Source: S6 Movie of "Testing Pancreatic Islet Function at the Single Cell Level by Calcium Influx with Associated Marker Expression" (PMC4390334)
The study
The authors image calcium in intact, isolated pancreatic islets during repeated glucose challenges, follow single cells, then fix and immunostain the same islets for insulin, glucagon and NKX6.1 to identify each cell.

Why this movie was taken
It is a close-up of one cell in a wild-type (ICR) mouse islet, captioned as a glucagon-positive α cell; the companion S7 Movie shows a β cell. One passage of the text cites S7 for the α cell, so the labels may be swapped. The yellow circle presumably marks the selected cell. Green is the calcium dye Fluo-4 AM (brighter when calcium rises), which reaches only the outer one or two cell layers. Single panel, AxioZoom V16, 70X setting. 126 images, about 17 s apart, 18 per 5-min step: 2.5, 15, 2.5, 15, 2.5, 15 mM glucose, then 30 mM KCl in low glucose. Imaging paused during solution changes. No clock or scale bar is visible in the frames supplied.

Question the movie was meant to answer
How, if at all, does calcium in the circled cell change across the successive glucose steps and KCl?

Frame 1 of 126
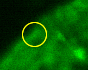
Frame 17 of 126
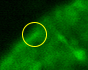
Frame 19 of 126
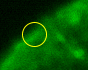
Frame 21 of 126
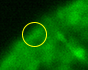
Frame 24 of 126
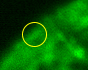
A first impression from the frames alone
The second low-glucose record repeats the first, so one low-glucose block is missing. Seen: frames 37, 47, 51, 53 and 54 match frames 1, 11, 15, 17 and 18 in structure, and the notes found the match extends to fine grain and image order. Inference: the block was probably recorded after the first challenge. It opens with fading signal over the cell just beneath the circled one, which had just been on a plateau, and frame 54 runs more smoothly into frame 58 than frame 18 does into frame 19. If so, the true pre-challenge baseline is absent. The circled cell's spike at frames 7 and 43 then counts once, and first-challenge amplitudes rest on a baseline from the wrong time.

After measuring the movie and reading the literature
Islet movie shows one low-sugar recording twice
In this calcium movie of a mouse islet, the 18 images shown as the first low-glucose period and the 18 shown as the second are the same recording, so one of the two periods is missing, and the published graphs for the same two cells carry the repeat.

The deciding test for order, original files with time stamps, cannot be run here, and the image-based dating tests are mixed. What follows is firm about the repeat and cautious about which slot is real.

The movie was meant to follow calcium in one islet cell through three rounds of low and high glucose. That works only if each step is a separate look at the living cell. Here two are not: the second low-glucose block (frames 37-54) is the first (1-18) again, in 18 of 18 images.

The evidence is camera grain. Two exposures of a living islet share tissue but not random noise. Every frame from 1 to 18 finds its best match in the file exactly 36 frames later. With a half-pixel offset removed, fine-grain correlation is 0.83-0.96 at unchanged brightness; neighbouring or wrongly paired images stay at 0.22-0.33. The circle's spike at frames 7 and 43 (1.113, 1.114) is thus one event.

S7, captioned as the companion cell of S2 Fig, has the same repeat (18 of 18). S8, a diabetic islet, has none. S9, the human islet, shows challenges 1 and 2 as the same 18 images, and its opening block is built from the last ten images of the third low block, eight used twice. That third block is the source: it runs smoothly where the copied part begins, while the opening block jumps where its pieces meet. Only about 90 of its 126 images are separate exposures.

For S6, I infer that the recording followed the first challenge (about 0.65). It fades 7%, as a recovering islet might; S8's genuine first block fades 1% and its second 14%. Against this, S6's own genuine third low block fades only 2%, and a structure-order test was inconclusive on resampling. The first reader's smooth-join argument does not help, since S7 and S8 joins are alike. If the recording belongs first, the second low-glucose block is what is lost.

The plots carry the repeat: S2 Fig shows it in both cells, and Figs 2D, 2G and 4A look the same by eye. Fig 1C and S3 do not, and Fig 5B does not clearly match S9. The passages read do not mention it. The "two significant decreases" in α cells therefore use one low-glucose recording twice for this islet.

In S6 and S7 all three high-glucose blocks are distinct, so the repeat does not remove those responses. The circled region rises in the first high-glucose block while the plotted α trace falls, so they differ. This is a data-assembly artefact; its cause is untested and nothing here speaks to intent.

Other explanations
1. Two real, quiet low-glucose recordings that look alike. Against: 18 of 18 pairs share random grain only at equal index; real pairs in S8 give 0.23-0.27. Under 0.01.
2. Fixed sensor pattern, compression or overlay. Against: would raise all pairs; wrong-index pairs 0.24-0.30. Under 0.01.
3. Repeat made only by the AVI export, plotted data sound. Against: S2A and S2B show the repeat; digitised by eye, S2A repeats at lag 36 frames, r 0.99, best circularly shifted lag 0.26. About 0.03.
4. The recording belongs in the first slot and the second low-glucose recording is the missing one. For: S6 block 5 shows that a post-challenge block need not fade; structure test inconclusive. Not excluded; about 0.35.
5. File mix-up versus deliberate filling of a gap. Not testable here; no view taken.

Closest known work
Nearest opened: PMC4941872, a survey of 20,621 papers with 3.8% containing duplicated still images, simple duplications often plausible honest errors. Same kind of problem; it screened still figures, not time blocks in movies. What is left as new is only this instance and its effect on these plots.
PMC4390334 (source, opened): plots the repeat without remark. My one search for a correction found none; it covers PMC titles and abstracts only, so a notice elsewhere is not excluded.
PMC13558592 (search opening only): video frame-duplication detection; method is related, data are not.
PMC3471958 (search opening only): α-cell calcium at low glucose; biology only.

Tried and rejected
Unregistered subtraction: only modest contrast. Background-only grain: too weak. Join smoothness as a dating test: fails in S7 and S8. Structure order as a dating test: inconclusive for S6 after resampling, so I withdraw the weight first put on it. Fading as a dating test: only suggestive, because S6 block 5 hardly fades. Searching S6 for the patch behind S2A: best r 0.89 for a 5 px patch at the frame edge, a maximum over many patches, not credible; 0.13-0.23 at the circle centre. My t-tests on the circle use autocorrelated frames and are not relied on.

